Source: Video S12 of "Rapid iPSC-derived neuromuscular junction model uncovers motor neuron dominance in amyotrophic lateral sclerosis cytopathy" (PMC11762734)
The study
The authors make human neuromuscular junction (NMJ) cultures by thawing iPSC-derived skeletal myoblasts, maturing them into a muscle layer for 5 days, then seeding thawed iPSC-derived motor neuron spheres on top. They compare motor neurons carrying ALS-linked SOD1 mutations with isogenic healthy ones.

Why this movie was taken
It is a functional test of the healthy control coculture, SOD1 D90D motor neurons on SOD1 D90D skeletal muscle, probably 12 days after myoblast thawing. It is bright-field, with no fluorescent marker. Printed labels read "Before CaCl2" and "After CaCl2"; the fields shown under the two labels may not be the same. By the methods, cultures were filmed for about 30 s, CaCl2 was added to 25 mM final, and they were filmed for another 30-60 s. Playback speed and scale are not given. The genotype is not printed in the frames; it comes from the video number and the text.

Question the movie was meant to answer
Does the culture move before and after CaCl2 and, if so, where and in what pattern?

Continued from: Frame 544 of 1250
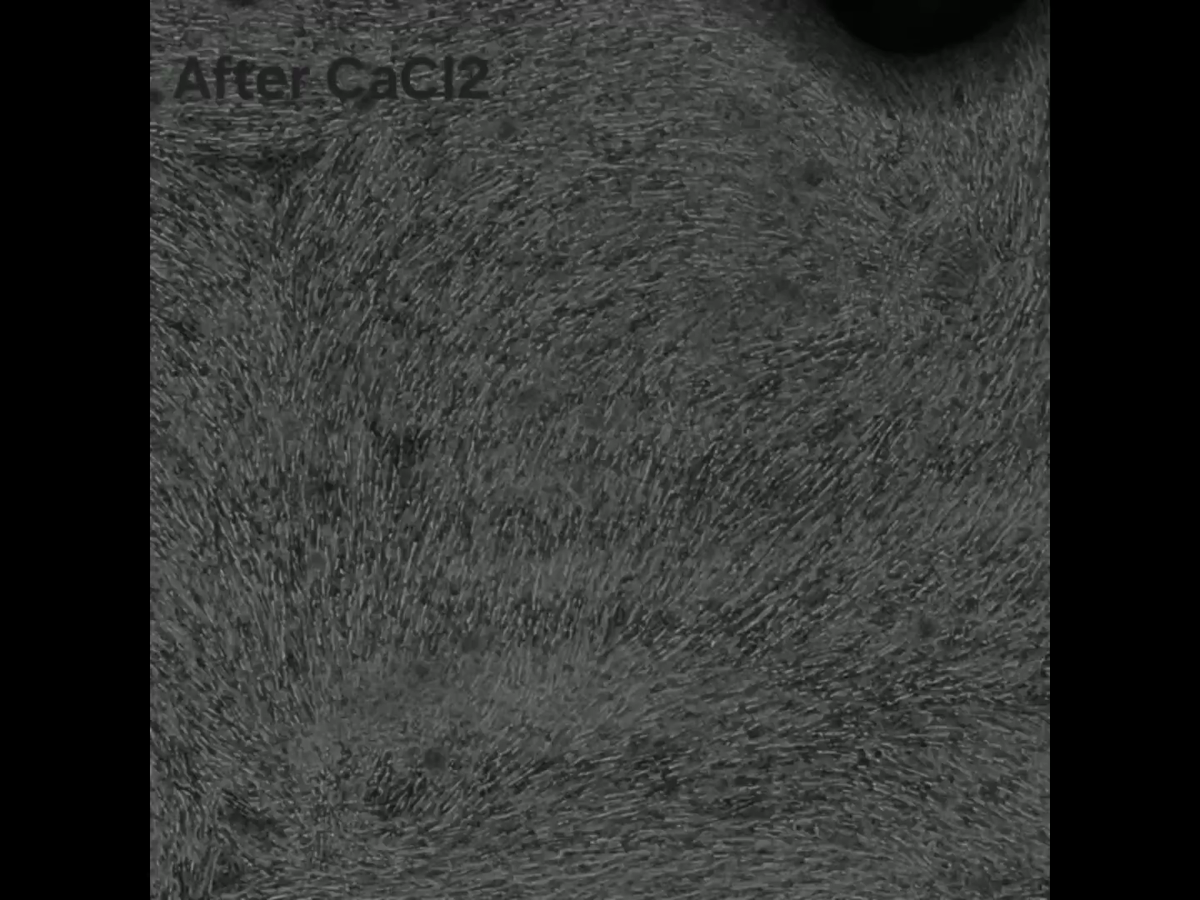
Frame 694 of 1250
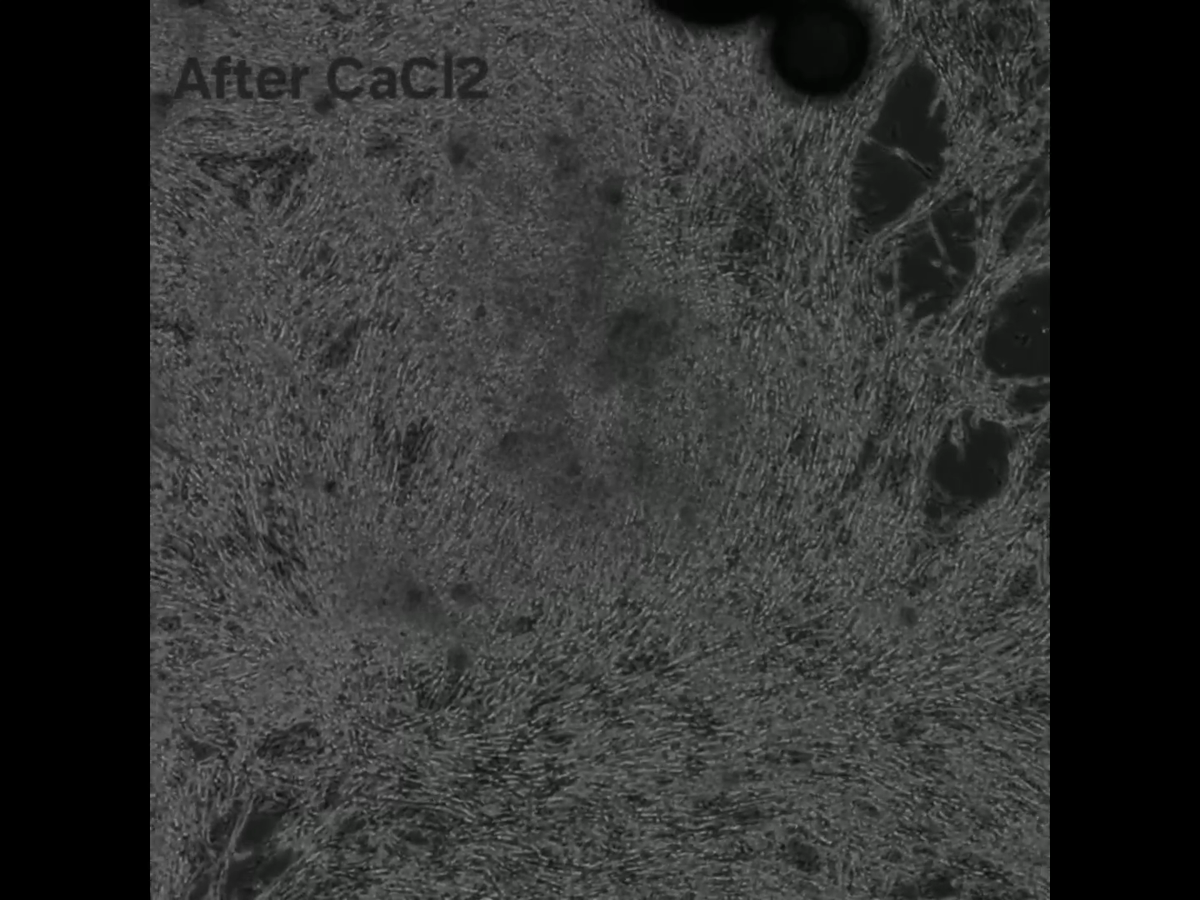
The muscle sheet now contracts, in repeated surges that add up. Within a few frames of 544 the swirl at the upper right begins to creep inward, and the tissue at the lower-left convergence point follows. Then four surges sweep the sheet, peaking near frames 583, 610, 640 and 673. Each rises quickly, slows almost to a stop and is followed by the next with little or no return. The dark patch near the upper-right boundary is carried about a fifth of the field's width toward the centre, with smaller steps later, and the lower-left tissue rises about a tenth. Upper-left landmarks barely move.

Long, aligned cells become short and crowded, and a hazy central zone appears, probably tissue thickening out of focus. Gaps open along the right margin, still bridged by strands, with smaller ones at the lower-left corner, as expected when tension exceeds local attachment.

Opposite sides surge together and keep their new positions, which liquid ripples cannot explain. Contractions arriving before the last has relaxed would sum this way, and lost adhesion would also prevent recoil. Such synchrony suits bursts of motor neuron firing, but human stem-cell-derived myotubes can also contract without neurons (PMC5760720), so the movement cannot be assigned to the NMJ.

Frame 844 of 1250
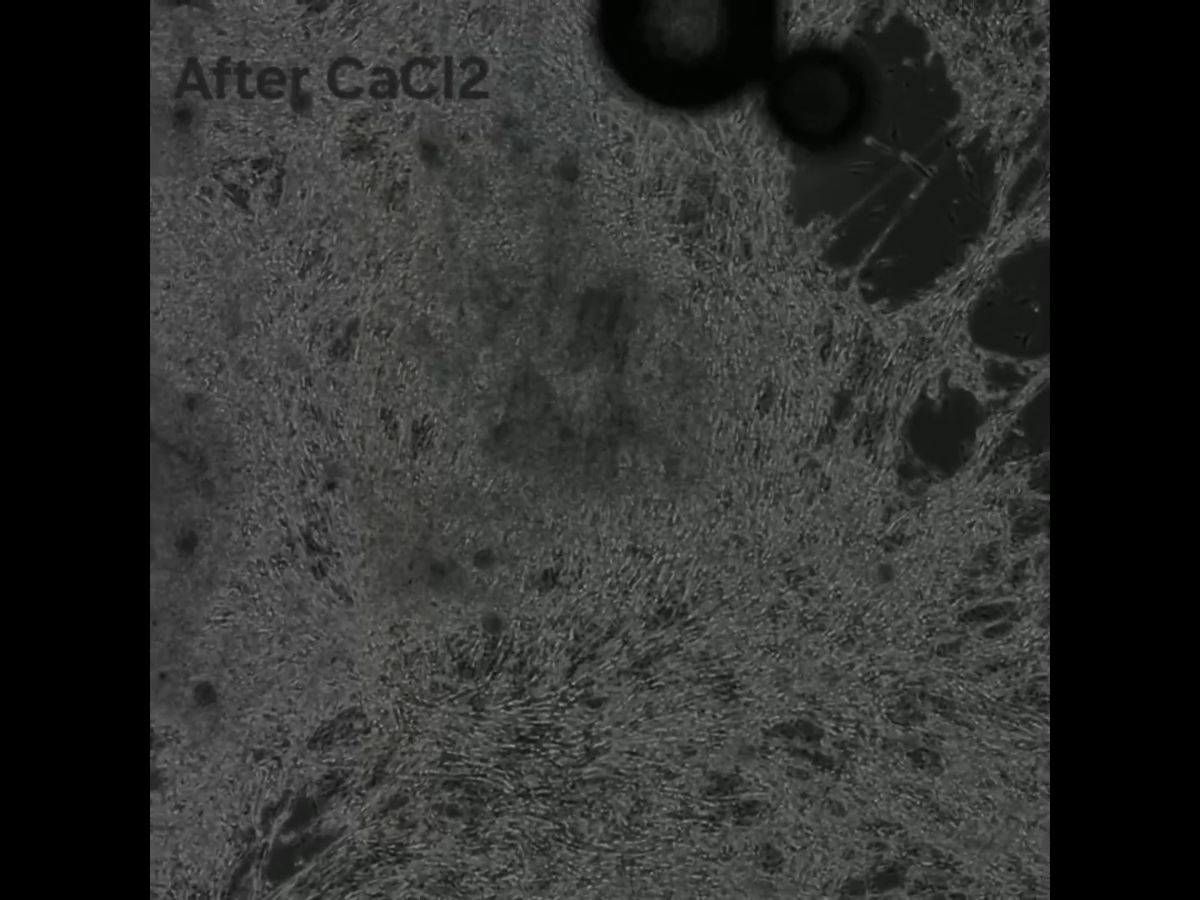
The muscle sheet keeps contracting rhythmically, but now it partly lets go between contractions. Surges peak near frames 709, 748, 793 and 841, with the interval lengthening from about 36 to 48 frames. Before each one the right-hand tissue slides back outward, undoing part of the last inward step, and the lower-left tissue moves outward in the same phase. So opposite sides shorten and relax together, as expected if myotube calcium rises and is pumped back across the whole field. Each release is incomplete, and the contracture builds step by step.

The pull is also broader than the mainly right-sided start. Tissue beside the right-hand gaps moves toward the centre and upward, the left margin moves inward, and a region left of centre barely moves. Fine marks in the bare area stay fixed as the cell edge moves past them, so the tissue is sliding over the dish.

The sheet fails at its weakest link: after the contraction near frame 748, the cell bridge between the two upper-right gaps thins and gives way by about 772, leaving straight strands, probably under tension. Forceful contraction is known to detach human iPSC-derived muscle from its dish (PMC11047953). Nothing here shows whether nerve bursts or the muscle itself sets the rhythm.

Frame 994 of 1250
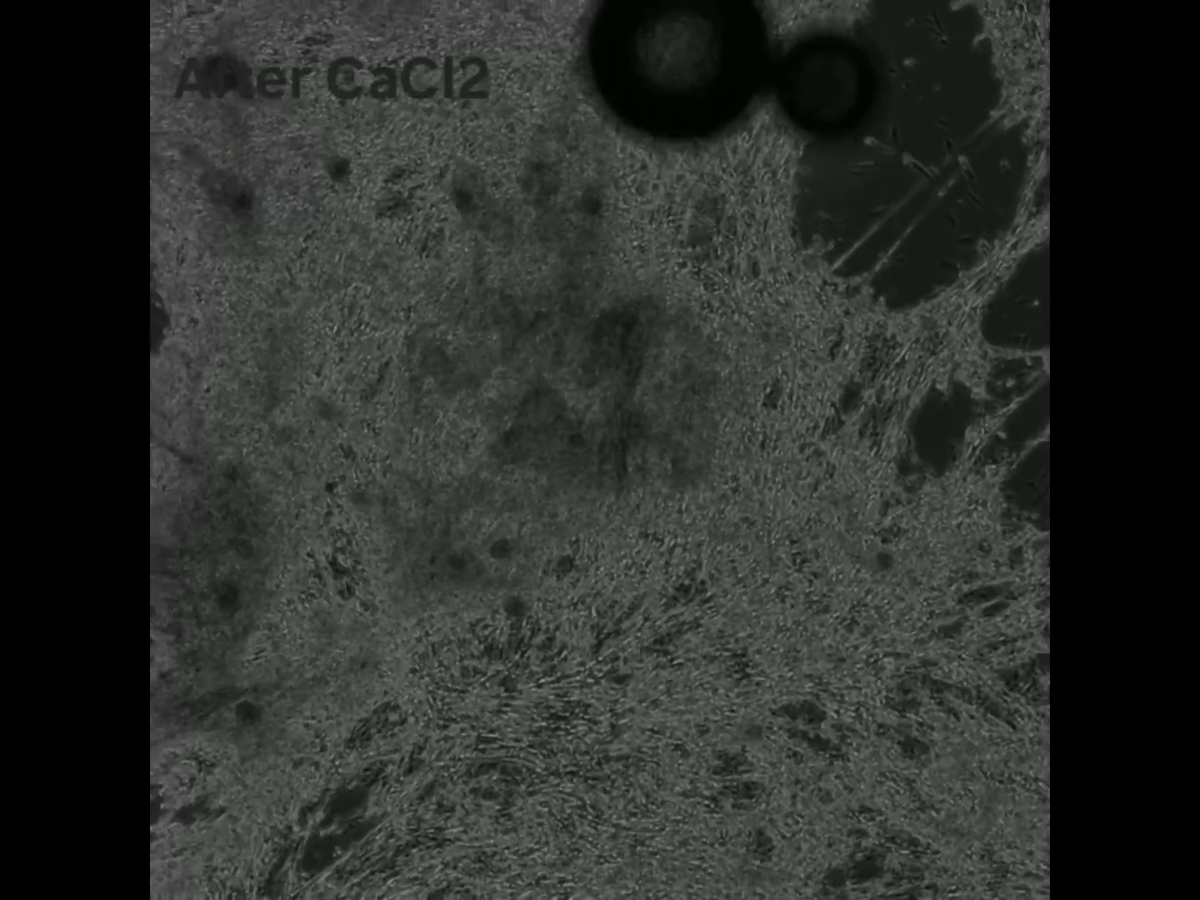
The muscle sheet goes on contracting and partly releasing about every 50 frames, with surges near frames 889, 940 and 991 and outward slips before each. This steadiness makes a rhythm of muscle activation the simplest reading, rather than one long contracture.

Most of the net inward travel now comes from the left. Upper-left tissue slides toward the centre and downward, and the lower-left gap and its neighbours move mainly inward. The left margin travels farther than the centre, so tissue between them is compressed; the hazy zone spreading along that margin is probably cells bunching or lifting out of focus. Small gaps also open there, suggesting that attachments are failing.

The region left of centre that barely moved at frame 844 is now carried along. The right side makes no net inward progress and ends slightly farther out, because its releases, clearest from about frame 964 to 985, are no longer outweighed by the next pull. As left-hand anchorage yields, surviving right-hand attachments and taut strands may help draw the sheet back.

Many round dark spots travel with nearby cells, so these, at least, belong to the culture; they could be neuron clusters or adherent debris. The driver, synaptic or direct, remains unresolved.

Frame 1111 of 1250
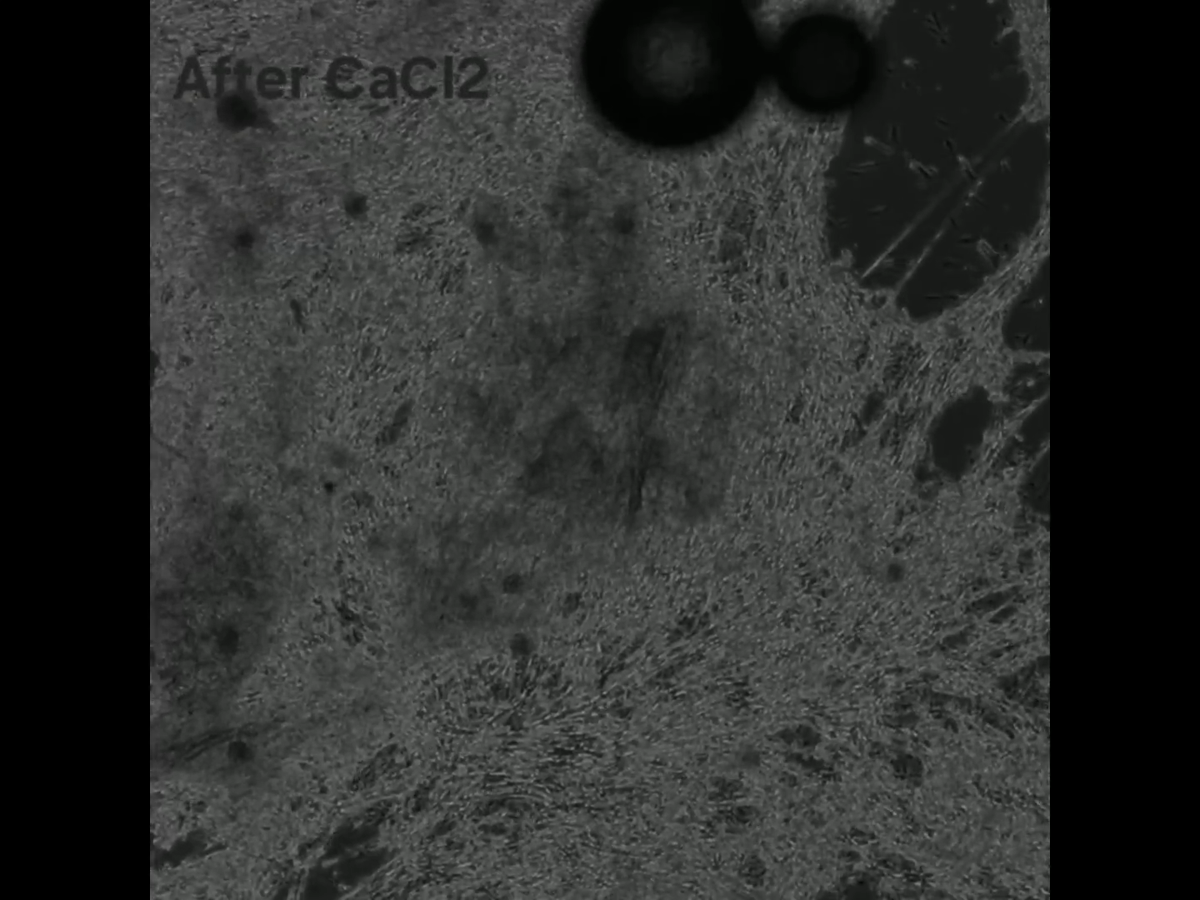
The muscle sheet contracts once more near frame 1042 and then relaxes for longer than in any earlier cycle. Tissue around the right-hand gaps slides outward, returns inward between about frames 1039 and 1060, then drifts outward from about 1066 to 1111, ending farther out than it began. In that last phase spots in the lower-left tissue also move outward, so the sheet lengthens between them, while marks on the bare dish stay fixed.

This is the same alternation of pull and release as before, about 50 frames after the previous surge. Widening on both sides fits falling myotube tension, with elastic recoil and surviving anchors drawing the tissue out, better than the right-hand attachments simply towing the sheet. The longer release could mean that the next activation is late, as a tiring muscle or a slowing neuron burst would make it; the movie cannot say which. The bubbles hardly move, which argues against sloshing as the driver.

The left side also slides downward, mostly before frame 1053 in its upper part, suggesting uneven anchorage. A gap at the left edge opens with the contraction and narrows with the release. The central haze persists with a darker streak, perhaps a fold, so compression is not undone. Nothing here distinguishes synaptic from direct calcium effects.

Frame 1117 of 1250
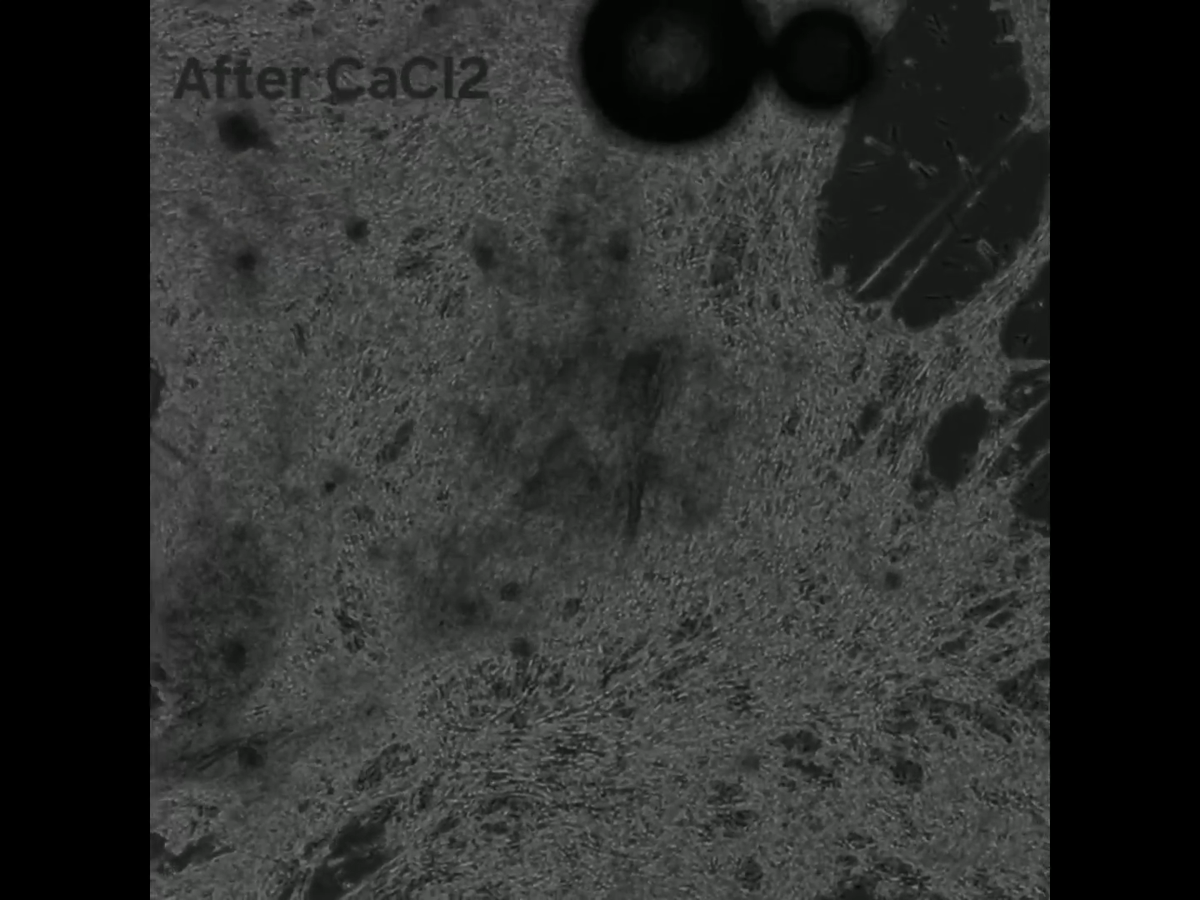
The muscle sheet contracts again, and more abruptly than before: within about six frames the long relaxation of frame 1111 turns into the fastest inward surge so far. Upper-left and central tissue slides downward throughout, while the aligned cells of the lower domain barely move, so the tissue between them is compressed lengthwise. Lower-left tissue also slides slightly downward and inward, and in the second half of the interval the right-hand gap edges shift inward. The small gap on the right keeps its outline, so its surroundings are carried along rather than torn.

Marks on the bare dish and a small speck left of centre stay fixed as cells slide past, so this is real tissue movement. The bubbles shift slightly the opposite way, which argues against simple drag by the fluid, though flow beneath a loosened sheet could contribute.

A pull from both sides fits renewed myotube tension, with the firmly attached lower domain acting as an anchor. This is about the thirteenth surge in a series that began soon after frame 544, so rhythmic contraction is now well supported. It follows the last one after a longer pause than usual, and the extra recovery may help explain its strength. Who sets the rhythm, motor neurons or the muscle itself, is not shown.

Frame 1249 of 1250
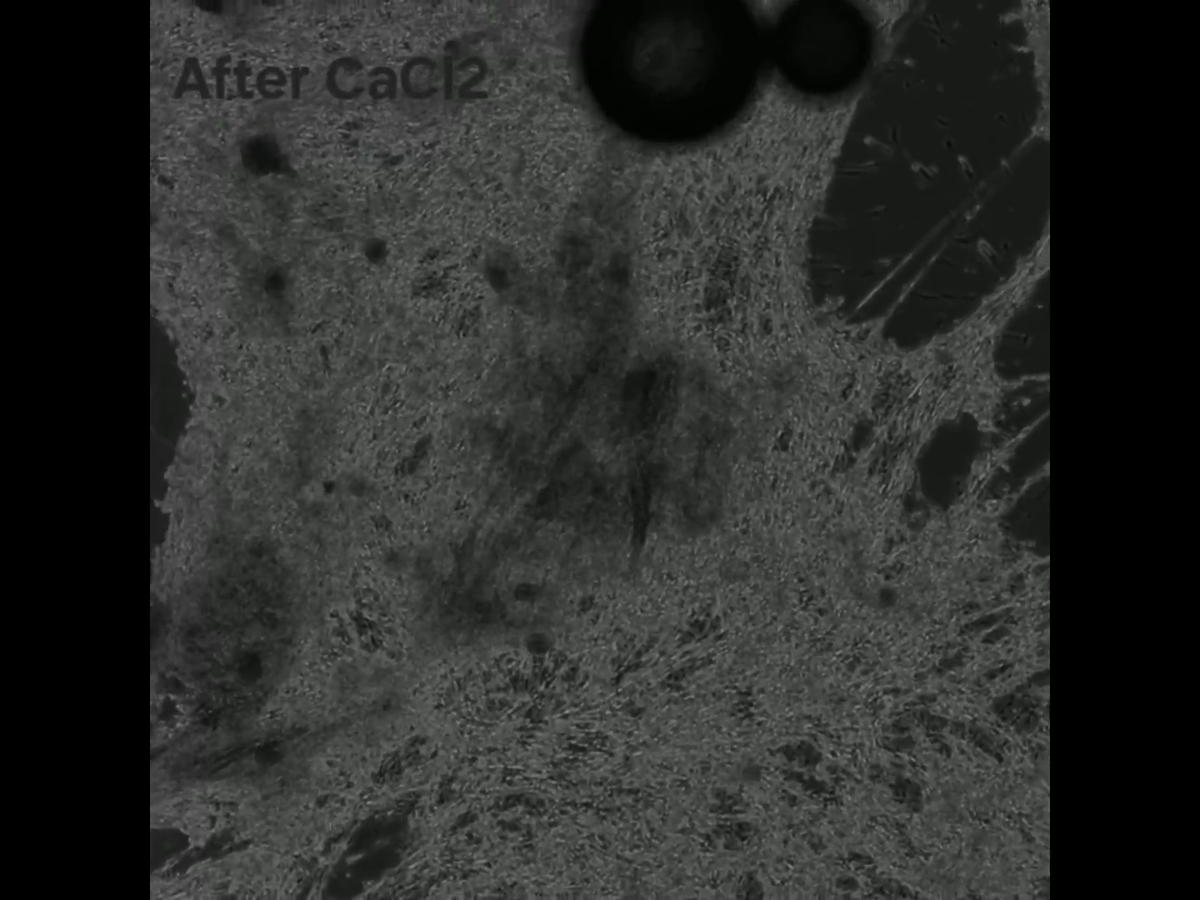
The muscle sheet keeps alternating between pulling inward and partly letting go, around a contracture that deepens only slightly. The margins finish closing by about frame 1139, spread until about 1178, close again by about 1204, spread by about 1227 and close once more by 1249, with surges peaking near 1183 and 1237. Gaps at the left edge widen as the tissue pulls in and narrow as it relaxes. Uniform flow would carry both margins the same way, and marks on the bare dish stay fixed, so cycles of myotube tension and elastic recoil fit best. These are about the fourteenth and fifteenth surges in the series, spaced more widely than the first ones.

Upper tissue also slides downward, mostly after frame 1183, while the lower domain stays more anchored. What little extra inward travel remains comes from the left, where the gap ends much larger, probably because attachments there have failed; the right side ends about where it began.

The culture thus moved visibly only after the disturbance linked to CaCl2 addition. Pulsing could reflect motor neuron bursts, but spontaneous activity in the muscle could produce it too.

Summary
In a working NMJ, calcium entering the motor terminal releases acetylcholine, which excites the muscle fibre to shorten. Before CaCl2 (frames 61 to about 390), the muscle layer is confluent, ordered into curving domains and motionless. From about frame 391 to 544, shifting liquid and a bubble disturb the view, but cells return to their old positions each time, so the sheet does not contract.

Contraction begins within a few frames of 544, at the upper-right swirl and the lower-left convergence point. About fifteen surges follow to the end of the movie. The first four, about 30 frames apart, add up with little recoil and open gaps on the right. From about 697 each surge is partly undone before the next, while the interval lengthens to about 50 frames and later up to 75. A cell bridge breaks by 772, and by 994 most net travel comes from the left. Late surges ride on a nearly stable contracture, with a thickened, probably folded centre and large tears. Elapsed time is unknown because playback speed is not given.

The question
The movie answers the question in part. Before CaCl2 the cells do not visibly move (frames 61 to 390), though near-identical frames could hide tiny twitches. Afterwards the culture clearly moves, across nearly the whole field and toward the centre, while the lower domain stays more anchored and the margins tear (frames 694, 844, 994, 1249). The pattern is rhythmic: sharp inward surges followed by slower, partial release, with a contracture that builds early and then levels off. Opposite sides move nearly together. CaCl2 timing is approximate, and no mock addition or receptor blocker is shown, so neither calcium as the cause nor motor neurons as the drivers is established.

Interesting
1. The sheet beats in near synchrony across regions whose cells point in different directions, first without recoil and later with it. Early contractions may sum before the muscle relaxes, or loosened tissue may slide and stay. I am confident of the rhythm, but not of its pacemaker. Calcium imaging of neurons and muscle with tubocurarine or tetrodotoxin, and a muscle-only culture, would show who sets the pace.

2. The sheet tears at its margins while the lower domain holds, leaving straight strands. Adhesion may be uneven, or tension may concentrate where cell alignment changes; the first pulling sites lie near such places. The tearing is clear; a link to alignment is a guess. Traction force microscopy, with alignment mapped beforehand, would test it.

3. Contraction follows the fluid disturbance by many frames. This lag could reflect calcium mixing, but flow might activate or loosen the sheet, and 25 mM CaCl2 also raises osmolarity. The companion Video S13, with the same labels and a similar disturbance, shows no sheet-wide contraction, so these stimuli are not enough in every culture; its frames do not name the genotype. Mock medium, osmolarity-matched sucrose and MgCl2, each added by gentle perfusion, would separate flow, osmotic and divalent-ion effects from a specific need for calcium.

